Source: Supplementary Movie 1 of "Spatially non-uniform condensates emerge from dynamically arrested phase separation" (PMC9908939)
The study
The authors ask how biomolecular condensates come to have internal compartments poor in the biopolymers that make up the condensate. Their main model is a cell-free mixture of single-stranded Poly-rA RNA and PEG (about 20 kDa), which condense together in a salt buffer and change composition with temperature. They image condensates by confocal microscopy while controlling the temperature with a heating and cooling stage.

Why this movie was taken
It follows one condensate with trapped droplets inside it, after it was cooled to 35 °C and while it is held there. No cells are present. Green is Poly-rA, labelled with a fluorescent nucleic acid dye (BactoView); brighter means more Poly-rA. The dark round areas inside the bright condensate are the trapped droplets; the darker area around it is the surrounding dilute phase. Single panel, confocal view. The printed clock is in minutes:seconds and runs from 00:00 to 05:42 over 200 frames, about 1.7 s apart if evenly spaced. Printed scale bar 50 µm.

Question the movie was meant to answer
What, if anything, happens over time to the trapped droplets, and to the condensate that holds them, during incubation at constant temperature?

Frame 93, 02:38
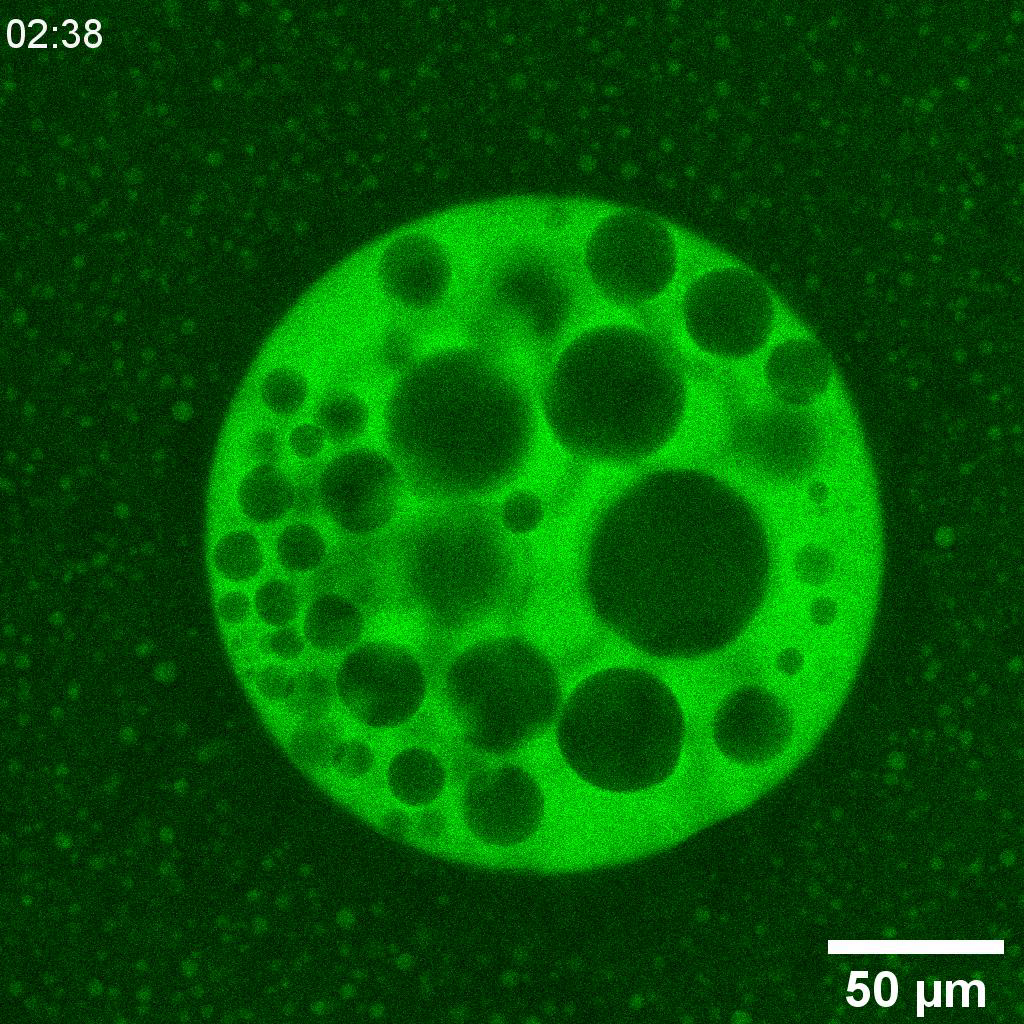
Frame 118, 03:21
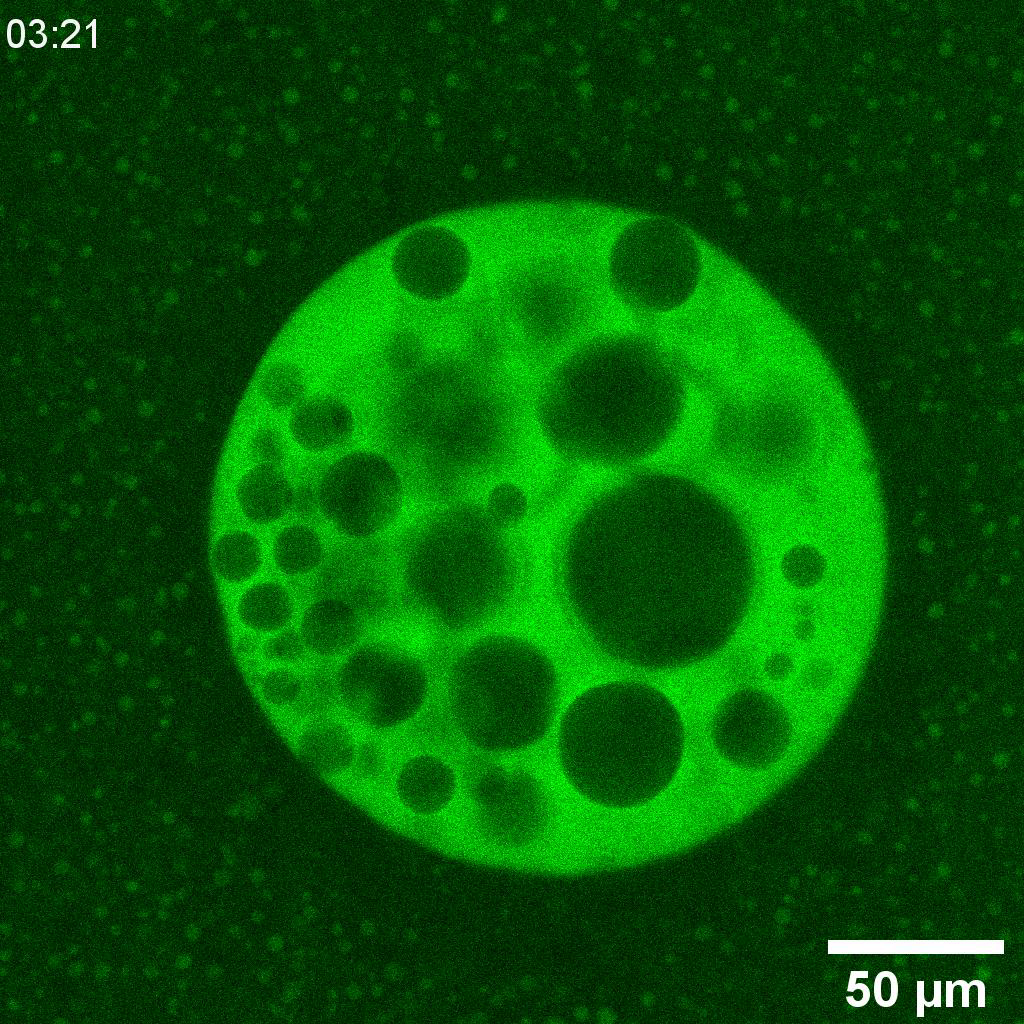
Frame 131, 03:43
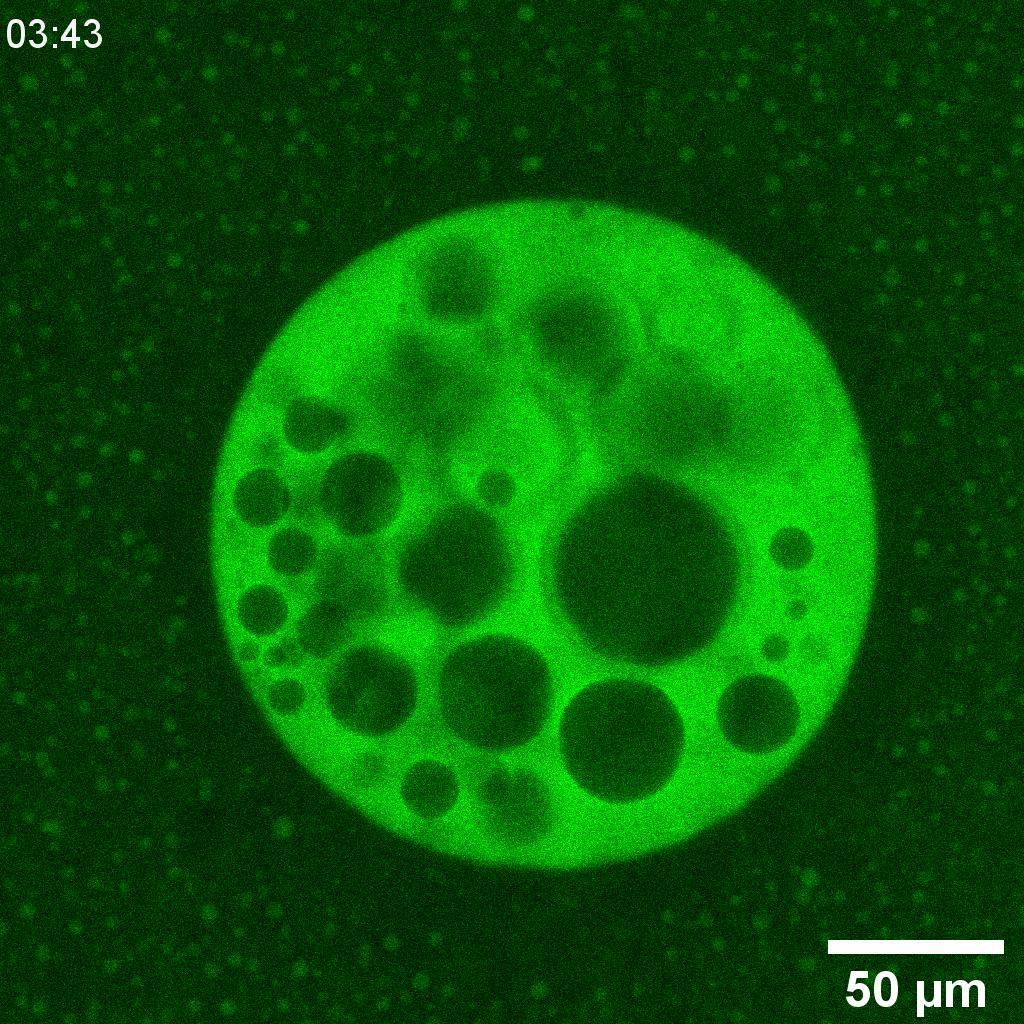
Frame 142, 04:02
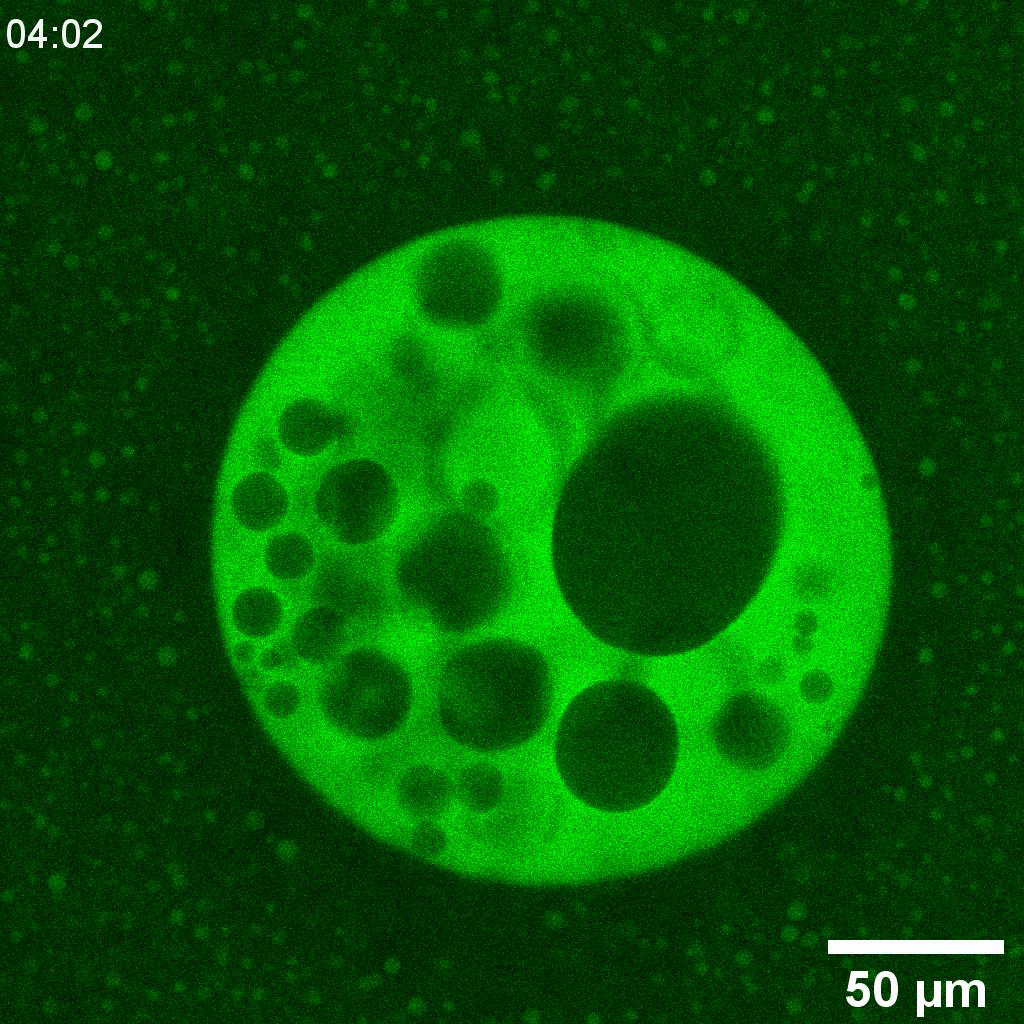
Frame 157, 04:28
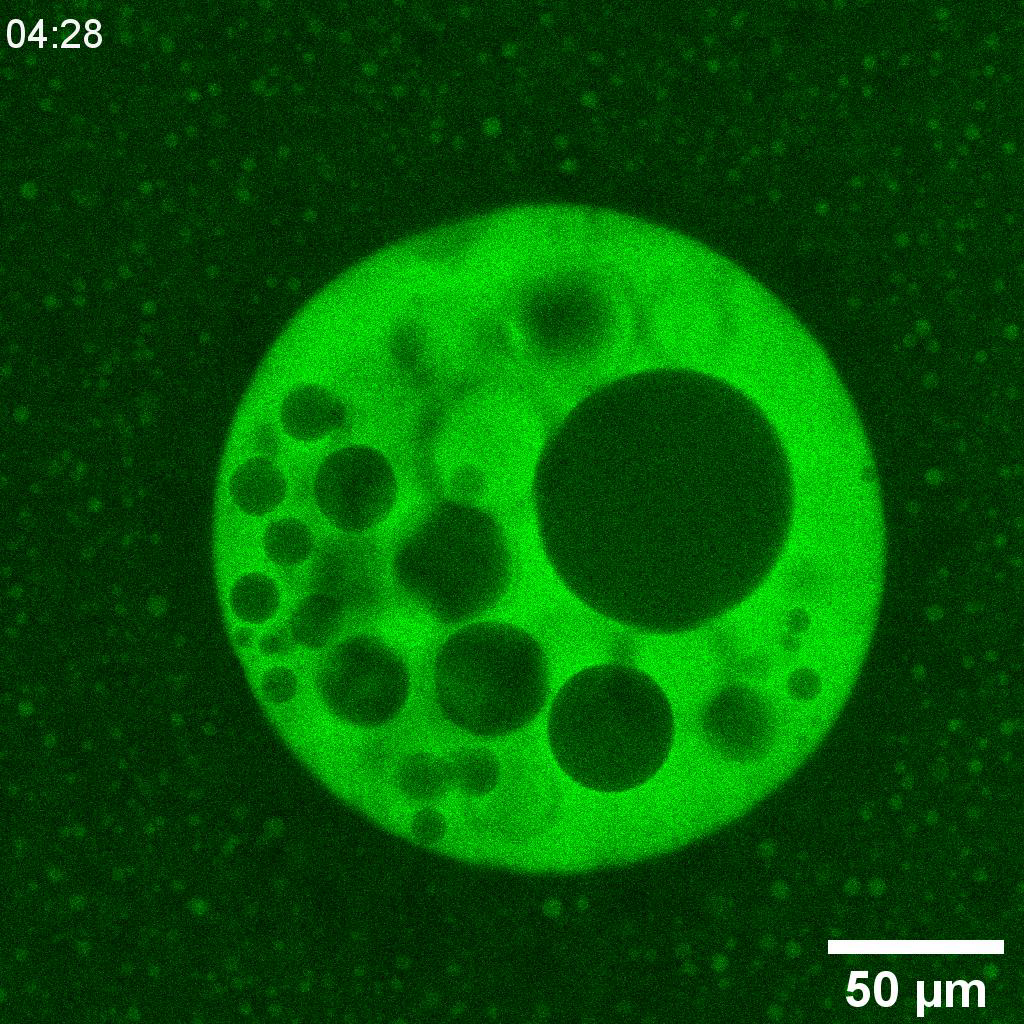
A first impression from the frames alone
Three neighbouring droplets burst outward one after another along the margin, at shortening intervals. The three droplets sit side by side, closed, for well over 20 s. The smallest opens by 03:05, its neighbour by 03:16 and the last by 03:22, in spatial order along the margin, with gaps of roughly 11 and 6 s. Independent film drainage could give this order by chance, but a domino is plausible: as each cavity is pulled flat by interfacial tension, it drags Poly-rA-rich liquid sideways and presses or shears the next droplet's film. Upper droplets shift toward the vacated site after 03:16, which supports such flow. Escape would then be cooperative.

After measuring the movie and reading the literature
Three neighbouring trapped droplets burst outward in turn
In one RNA condensate, three droplets lined up under the edge opened to the outside one after another within about 17 seconds and tugged on their surviving neighbours, but none of the other 12 bursts counted was followed by a neighbour's, so a chain reaction is not shown.

The test this idea most needs came out against it. If one burst sets off the next, a burst should often be followed by its neighbour's. Of the 14 margin ruptures I listed by eye in this one condensate, 2 were followed within 6 frames by an adjacent droplet's, both inside the row the first reader picked; 0 of the other 12 were. The next burst was one of the two nearest margin droplets in 3 of 13 cases, as chance predicts. A causal test, such as bursting one droplet by laser, cannot be run here.

The sequence itself is real. A droplet at the edge is held in by a thin film of RNA-rich liquid until that film breaks. The smallest of three is closed at frame 108 and gone, leaving a dent, at 109. Its neighbour gapes open at 115 and the third at 119. The gaps are 10.3 and 6.9 s, each uncertain by one frame. It is no splice, focus or saturation artefact.

Neighbours also move. After the first burst the second droplet shifts about 6 px. After the second, the third slides about 18 px (5 um) toward the vacated site, fastest in the frame before it opens, against a baseline of 0.2-0.3 px per frame. Capillary closing of the cavity is the likely cause (inference). Clear drag of this kind appeared in only 4 of 13 measurable bursts. One of the four, at frame 63, pulled nearby droplets strongly without an adjacent margin droplet opening, so drag alone does not break films.

The films had dimmed together for tens of seconds and were near the blur limit beforehand. Their centres show no extra thinning after a neighbour's burst. Only the flank facing the vacated site dimmed before the second and third ruptures, in one or two frames each. Bursts are weakly clustered in space and time, down to p=0.009 in one post hoc window, but not once this triplet is removed. The next droplet in the row was dragged yet opened about 65 s later.

I therefore favour independent film thinning with local drag (0.75), leaving 0.2 that a burst advanced its neighbour's. What is seen is order and motion in one row; cause is untested. The other movies are simulations and cannot test it.

The paper prints two of these bursts in Fig. 3a, at 197 and 203 s, as fusion with the outside, and models such losses without correlation. Domino rupture is known in foams (PMC6435646), and popping vacuoles in DNA droplets (PMC10275875). What is left as new is the timing and the measured drag.

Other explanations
1) Cooperative triggering (domino), about 0.2 for at least one of the two later bursts being advanced. For: the drag, L's 11 px step in its last closed frame, flank dimming. Against: only 2 of 14 bursts followed by a neighbour, both in the selected row. The burst at frame 63 (134 deg) also drew in nearby droplets (6.7 px against 2.5 px far) but its adjacent margin droplets did not open within 6 frames, so drag alone is not sufficient. The next droplet of this row (about 113-115 deg) was dragged in frames 117-122, left focus and opened only at 157, about 65 s later.
2) A shared cause such as rotation, sinking or a jolt pressing that sector outward, about 0.1, overlapping the independent account. For: slow outward drift of the three and shrinkage of the condensate (fitted radius 342.6 px at frame 1, 331 at 196). Against: no jump of outline or distant blocks before frame 109.
3) Focus artefact. Rejected for M and L (open mouths) and unlikely for S (dent in the frame it vanishes); about 0.01.
4) Merging with each other. Rejected: each closes separately and the dent is on the outer side.

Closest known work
Nearest: PMC9908939 (opened), the same movie: reports outward merging and shows two of these three bursts. Left as new: their order and timing and the measured drag on neighbours, in one condensate. PMC10275875 (opened, search passages): vacuoles in DNA-nanostar droplets pop at the interface and the popping moves the droplet; same rupture with mechanical recoil, but enzyme-driven and with no neighbour triggering in the passages read. PMC6435646 (opened, search passages): collective bubble collapse in a quasi-2D foam, where one film's rupture breaks the next; same domino idea, but gas foam, about 0.04 s and deliberately triggered; it cites work on popping avalanches and bubble-raft cooperativity that I did not open. Searches found no nearer case.

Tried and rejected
Neighbour-following test: came out against a general domino (2 of 14, 0 of 12 outside the row; next-burst rank at chance). Film-thinning step after a neighbour's burst: none; sub-resolution thinning not excluded. Temporal clustering alone: 5 in 19 frames, p=0.26; space-time clustering ranges from p=0.009 to 0.45 with window and list and vanishes without the triplet. All-burst drag test: near droplets clearly exceeded baseline and far droplets in only 4 of 13; some baselines are inflated by bad matches, and L's burst had no measurable near droplet. Could not be run: causal test (triggered burst), film thickness below resolution, other condensates. Automatic dent list: unusable alone, since thin films read as open; ruptures checked by eye. Cavity-filled centroid jumps; replaced by a circle fit. First displacement script failed, rerun as a check.

